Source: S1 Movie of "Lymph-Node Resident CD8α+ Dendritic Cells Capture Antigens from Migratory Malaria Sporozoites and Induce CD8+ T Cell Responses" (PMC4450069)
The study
The authors inject Plasmodium berghei sporozoites, the malaria stage transmitted by mosquitoes, into mouse skin. They use modified parasites, antibody treatment, mice lacking particular immune cells, and fixed and live imaging to ask how parasite antigens come to be presented to CD8+ T cells in the skin-draining lymph node.

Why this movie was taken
It is part of the description of parasites inside the draining lymph node of a living, anaesthetised mouse. It shows the exposed popliteal lymph node of a CD11c-EYFP reporter mouse 5 h after intradermal injection (footpad, according to the text) of 100,000 P. berghei CS5M GFP sporozoites. Two-photon microscopy; single panel. Green: CD11c-EYFP cells (dendritic cell reporter). Red (pseudo-colour): GFP sporozoites. Gray: second-harmonic signal, labelled collagen on the title card and lymph node capsule in the caption. Stacks of 30 µm were taken every 40 s for about 40 min. The movie opens with a title card; the printed clock reads h:min:s. No scale bar is visible in the frames supplied.

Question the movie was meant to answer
How do sporozoites behave in the lymph node over this period, and where are they relative to the CD11c-EYFP cells and the collagen?

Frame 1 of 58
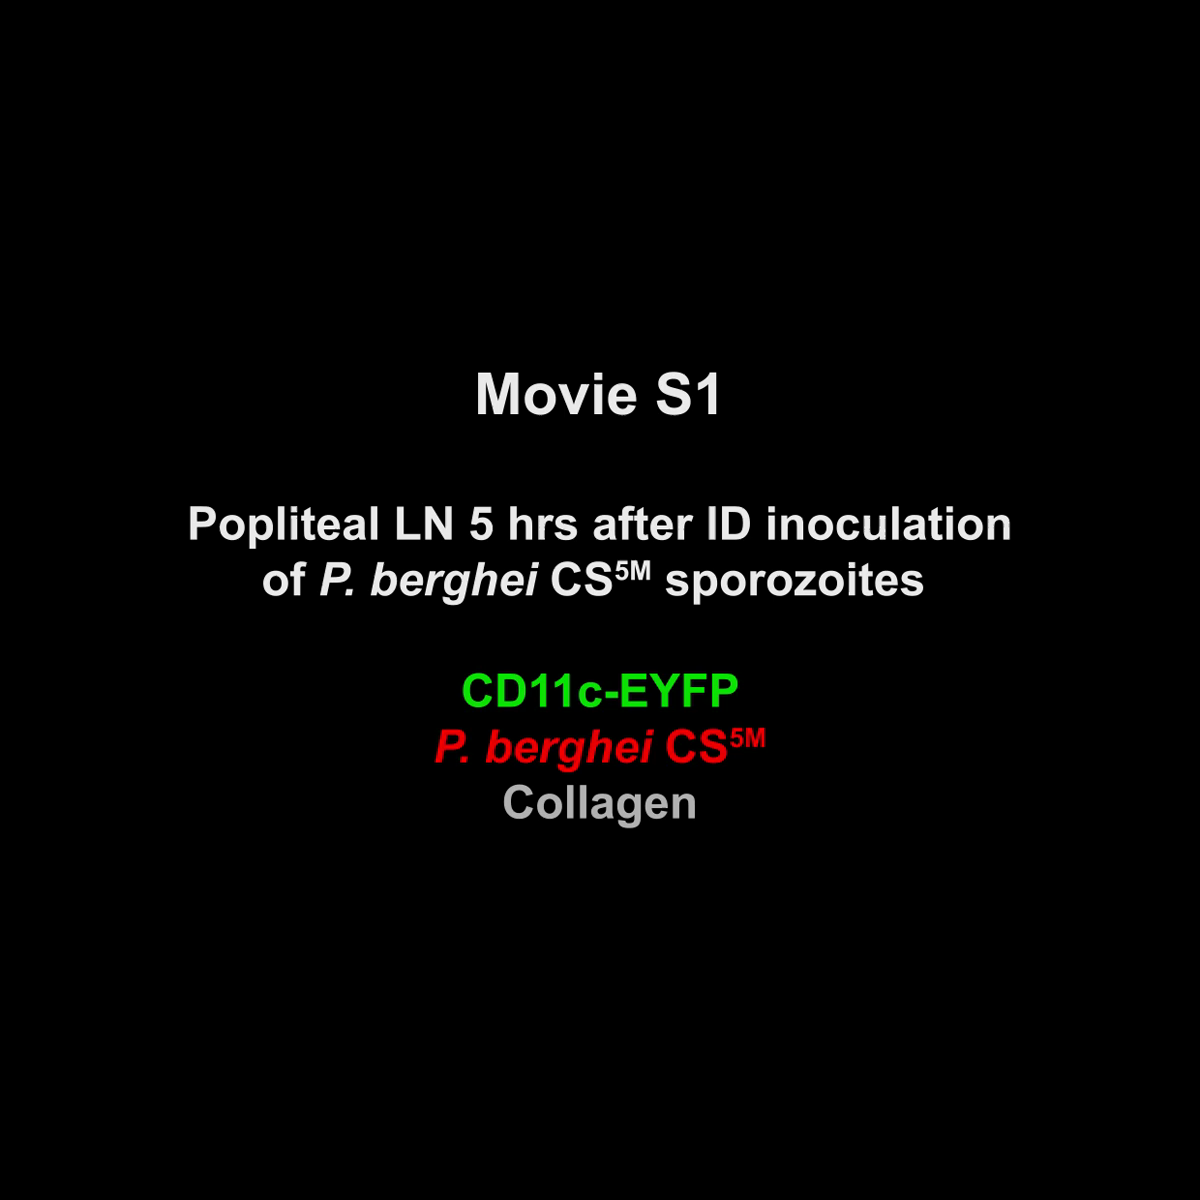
The system is a living popliteal lymph node, which filters lymph draining from the footpad, five hours after *Plasmodium berghei* sporozoites were placed in the skin. Afferent lymph enters the subcapsular sinus beneath a collagen capsule, passes sinus-lining macrophages and then drains towards the medulla, while dendritic cells lie close to the sinus and in the T cell zone. In other work, sporozoites glide through skin at roughly 1–2 µm/s using an actin–myosin motor coupled to surface adhesins. Most successful ones enter blood vessels and go on to the liver, but some enter lymphatics and are stopped in the node, where most are eventually degraded.

Antigen can reach the node inside these parasites or be carried there by migrating skin dendritic cells. This movie addresses the first route, asking whether arriving sporozoites still move, and whether they lie near the capsule or CD11c-EYFP cells that might prime CD8+ T cells. EYFP reports CD11c promoter activity, which is also found in some node macrophages, and GFP marks the parasites' own cytoplasm. With 40 s between stacks, a gliding parasite should shift by several body lengths, whereas a trapped one should stay put.

This frame is only the title card, so the state of parasites and host cells is not yet visible.

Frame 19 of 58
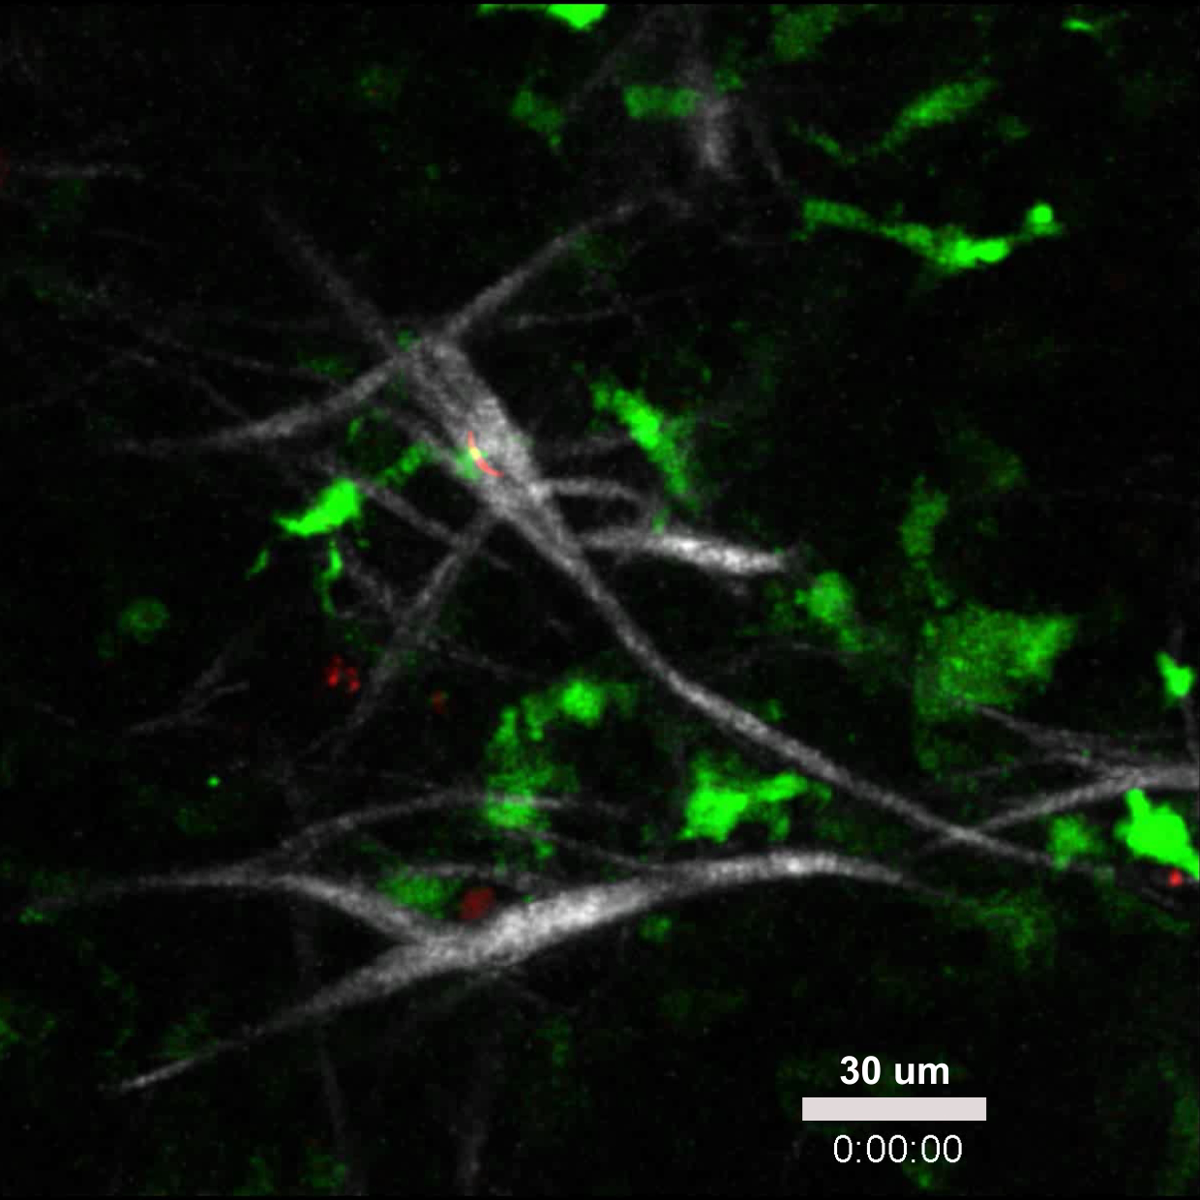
The clock now starts at 0:00:00, and the node still holds at least one parasite with intact form five hours after injection. This sporozoite is a slender crescent about 9 µm long, close to the usual sporozoite length; keeping that curved shape and its cytoplasmic GFP suggests that its pellicle and membrane are intact, though not that it is moving. It lies along a thick collagen bundle, over a patch of CD11c-EYFP signal, near a branched, dendritic cell-like cell. Because the stack spans 30 µm, the overlap shows proximity, not contact or uptake.

The other parasite-channel signal is rounded or broken into puncta, including a 6 µm blob beside collagen and a spot next to a bright EYFP cell. These may be parasites degraded inside phagocytes, possibly EYFP-negative macrophages, but autofluorescence or end-on parasites could look similar. The branching collagen suits capsule or nearby stroma, so this is probably the node's outer region. Motility cannot be judged yet.

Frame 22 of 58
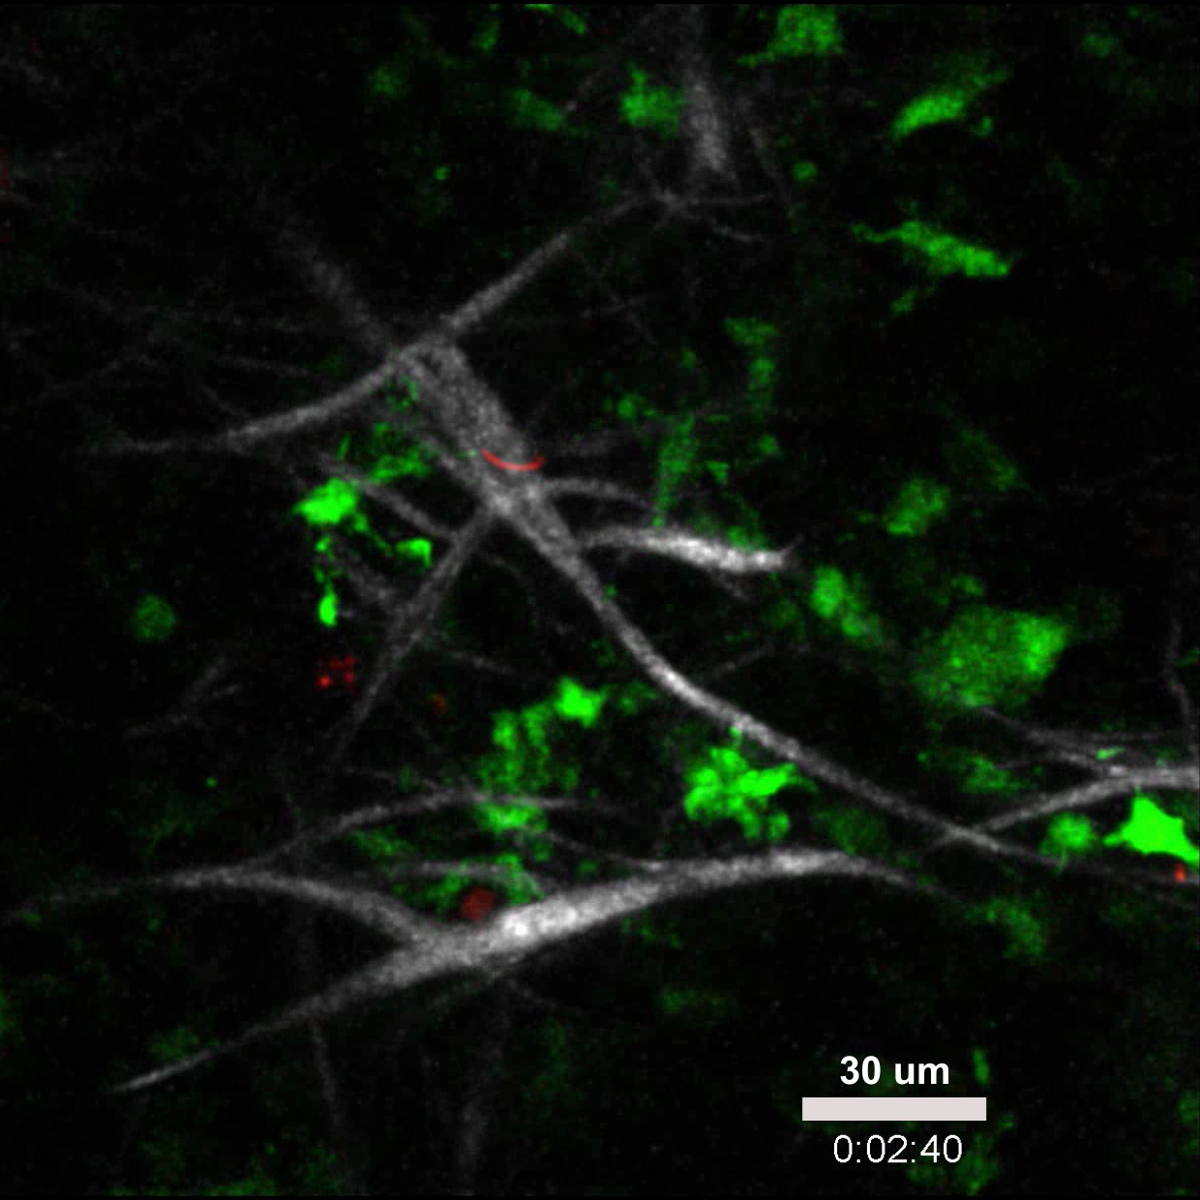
The intact sporozoite is no longer holding one position: it pivots on the collagen bundle and slides a few micrometres, keeping its crescent shape. Its axis turns from steeply oblique to nearly crosswise to the bundle, mostly in the first 80 s, while its centre shifts only about 5 µm in 160 s. The shift follows its own curve, as slow gliding would, but is far below skin gliding speeds. It may be weakly motile or partly anchored, although 40–80 s gaps could hide faster circling.

A bright CD11c-EYFP process lies along one end of the parasite at 0:40. By 1:20 it has become a compact body with a thin trailing tail, about 5 µm clear of the parasite (2–3 µm from the tail), and by 2:40 it is gone from view. This looks like a brief encounter without capture, though the cell may have nudged the parasite. The nearby branched EYFP cell extends and reshapes processes while its body stays put, as probing dendritic cells do. The rounded and punctate parasite-channel signals remain essentially in place, suiting debris or retained parasites better than gliding ones.

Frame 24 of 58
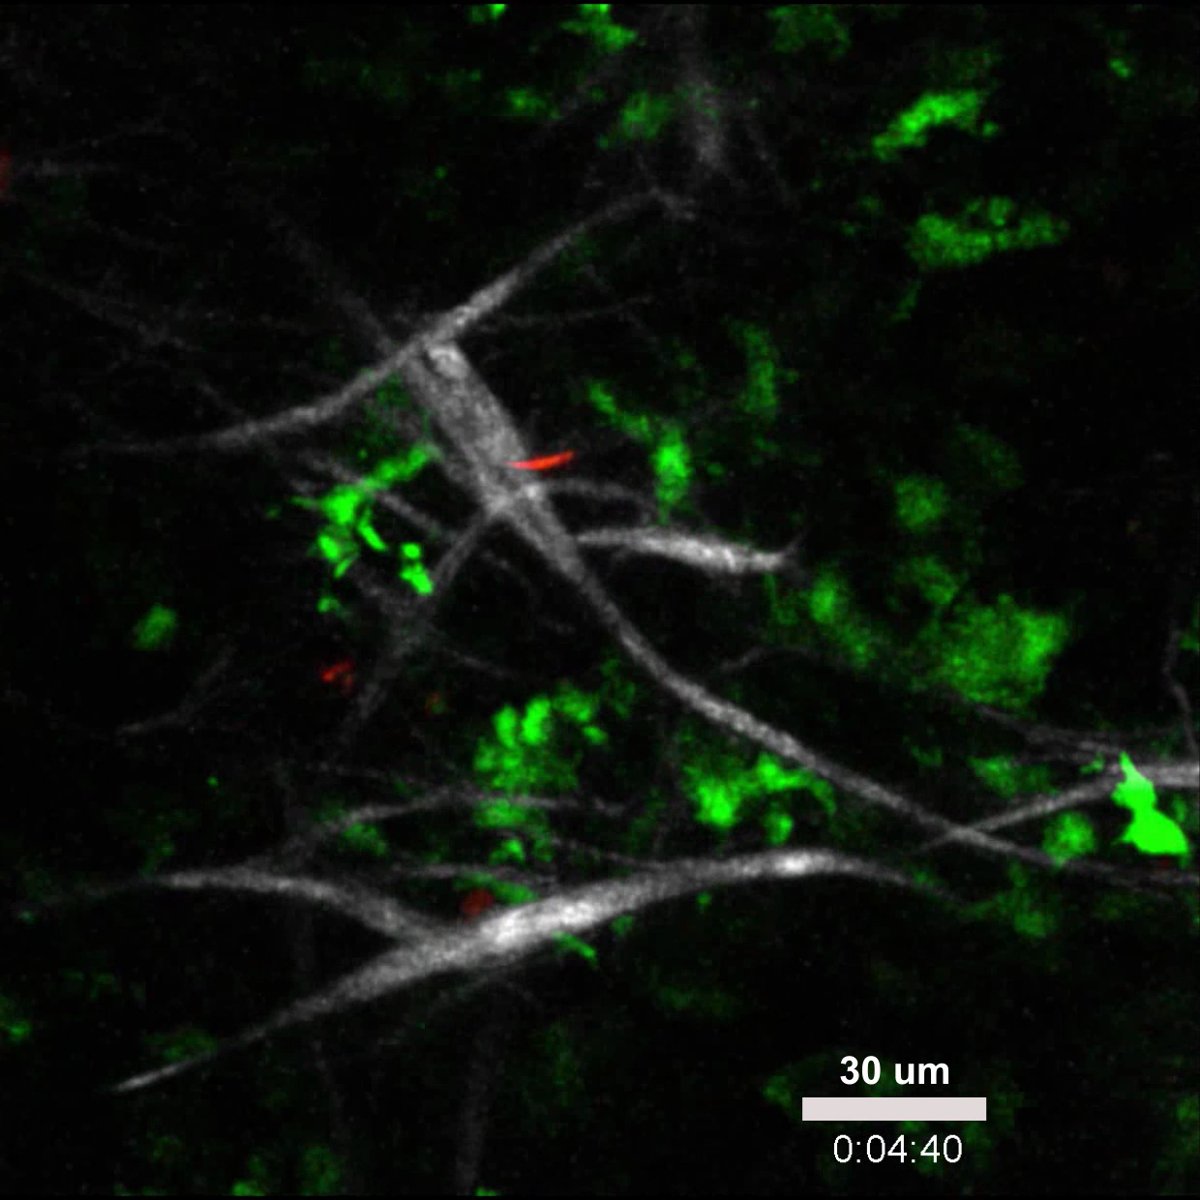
The sporozoite advances in one short step and then stalls, so its movement looks intermittent rather than like sustained gliding. Over the first 40 s it slips about 5 µm along its own curve, off the edge of the collagen bundle, while the collagen stays in register, so tissue drift does not explain the step. For the next 80 s it barely moves, one end still at the bundle; which end is apical cannot be told from this label. Its crescent flattens and brightens, probably because the parasite rolls or tilts so that its curve lies along the optical axis. Repeated adhesion and release, or confinement by stroma, would fit; a quick out-and-back excursion between stacks would not be seen.

No CD11c-EYFP cell is engaging it: the branched cell spreads into thinner, beaded processes and the cell ahead contracts, the nearest signal still about 7–8 µm away. The rounded and punctate signals stay put, although the spot beside the brightest EYFP cell fades as that cell reshapes. It may have been covered, taken up or lost from focus.

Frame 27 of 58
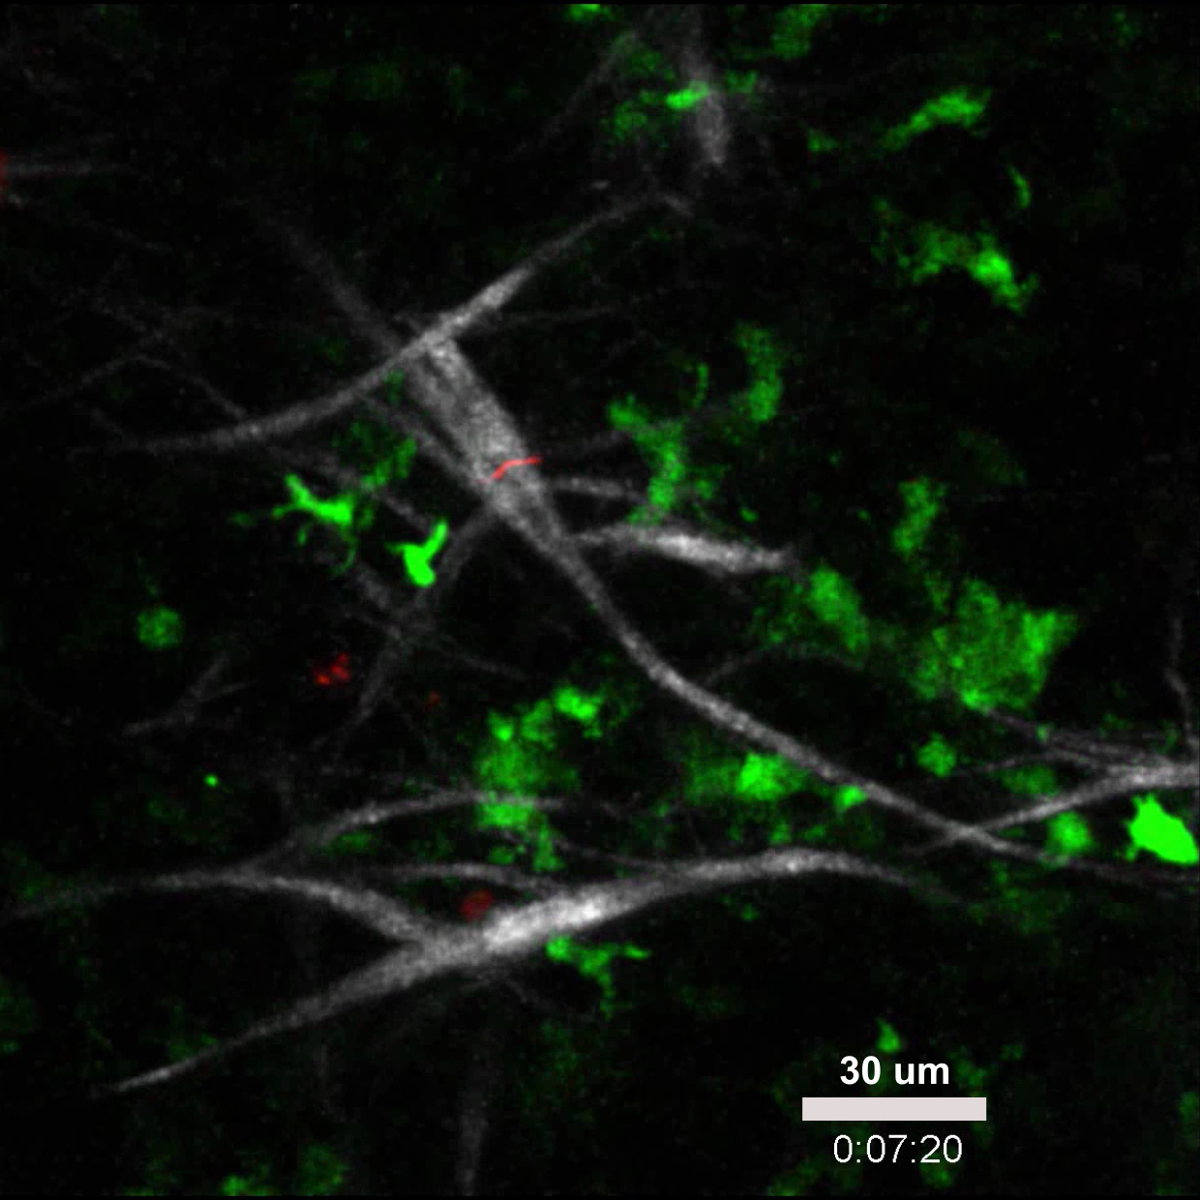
The sporozoite reverses, so its motion now looks like back-and-forth movement about one site rather than progress through the node. It holds still until 5:20, then slides back across the edge of the collagen bundle, shifting its centre about 5 µm by 7:20 while the collagen stays in register. It also bends, from a straight sliver to an arc to a thinner, slightly kinked form. This suggests a living, flexible parasite, perhaps attached at one patch. In vitro, salivary gland sporozoites usually circle, whereas shuttling over one adhesion site ("patch gliding") is known from haemolymph sporozoites, and a similar movement, with bending on the spot, from mutants lacking the actin-binding protein coronin (PMC4943629). Any likeness here is therefore only an analogy. Tissue forces, or movement while the stack was scanned, could contribute.

CD11c-EYFP cells are not visibly pulling it: the branched cell resolves into compact bodies with short arms about 10–11 µm away, and others retract and re-extend processes in place. The parasite-channel puncta rearrange slightly but stay put, consistent with debris held locally, possibly inside a phagocyte.

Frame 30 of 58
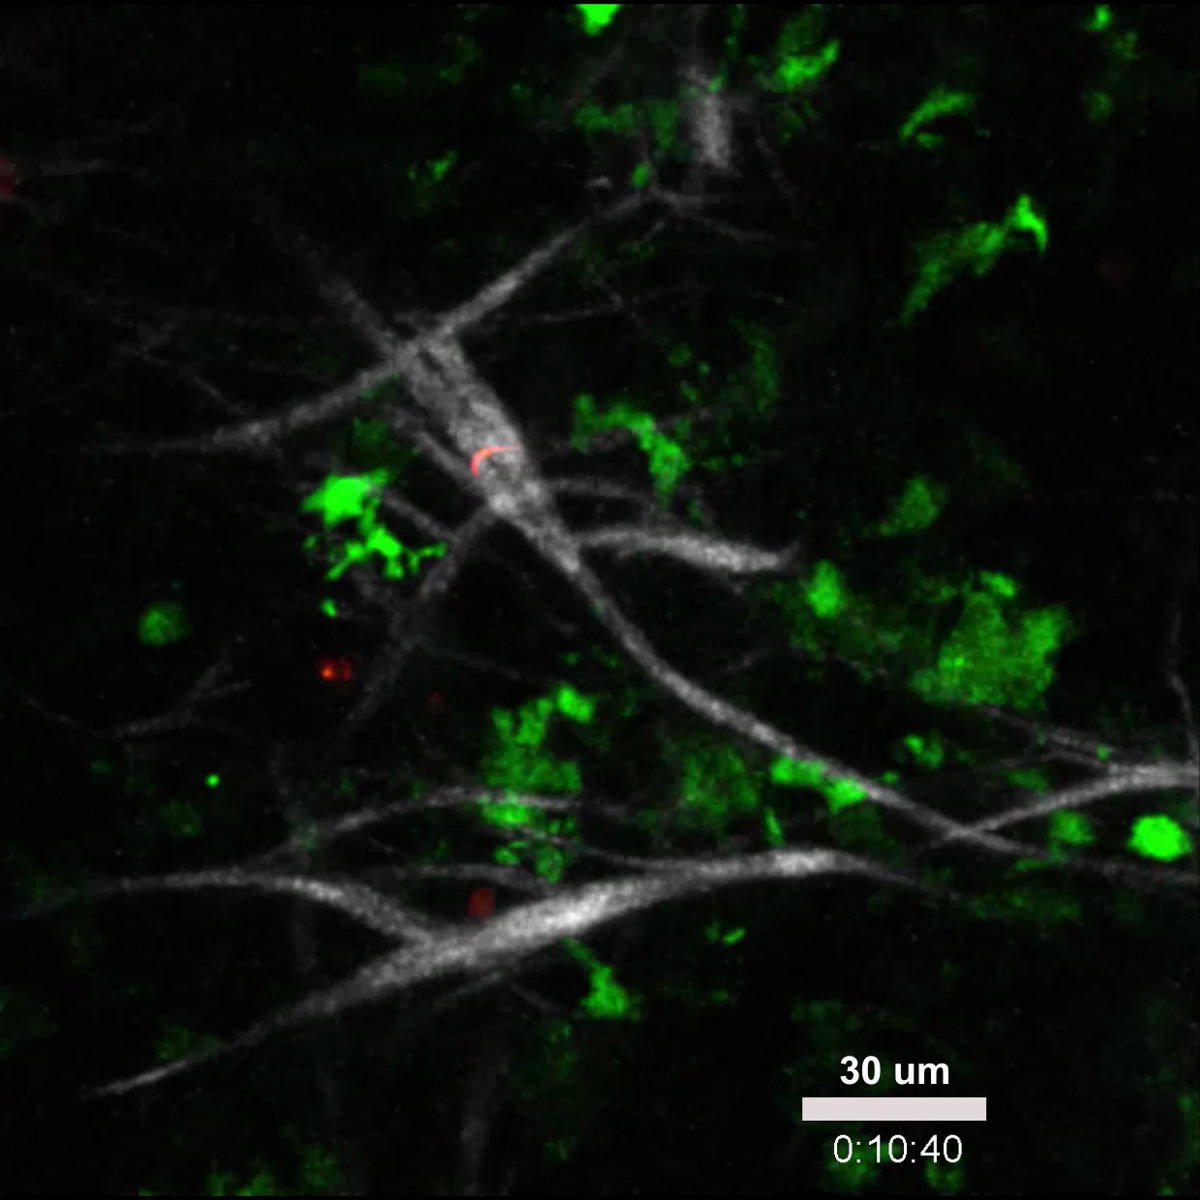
The sporozoite remains tethered to this site and keeps working back onto the collagen bundle, bending more tightly as it goes. It changes little until 9:20, apart from straightening and briefly thinning, probably as part of it tilts out of focus. In the next 80 s its centre moves about 4 µm, giving a net shift of about 5 µm, and by 10:40 it has become a hook lying almost entirely over the bundle, while the collagen stays in register. Repeated change between sliver, kink and hook strengthens the case for a living parasite flexing around a local attachment or obstacle, though a curved parasite rolling over would also look more hooked.

CD11c-EYFP cells on either side remain over 10 µm away. One beside the bundle rounds up, then spreads into lacy processes without visibly reaching the parasite, so this looks like local surveillance. The puncta have condensed in place, and one now also shows EYFP-channel signal. Uptake by a CD11c-EYFP cell is possible, but GFP–EYFP spectral overlap or lysosomal autofluorescence could explain it. Beside the brightest EYFP cell, a dim parasite-channel spot shows again at 8:40–9:20, about 4 µm from where one faded earlier, and is lost by 10:40 as that cell rounds up. If it is the same spot, its earlier loss may have been a change of depth rather than uptake.

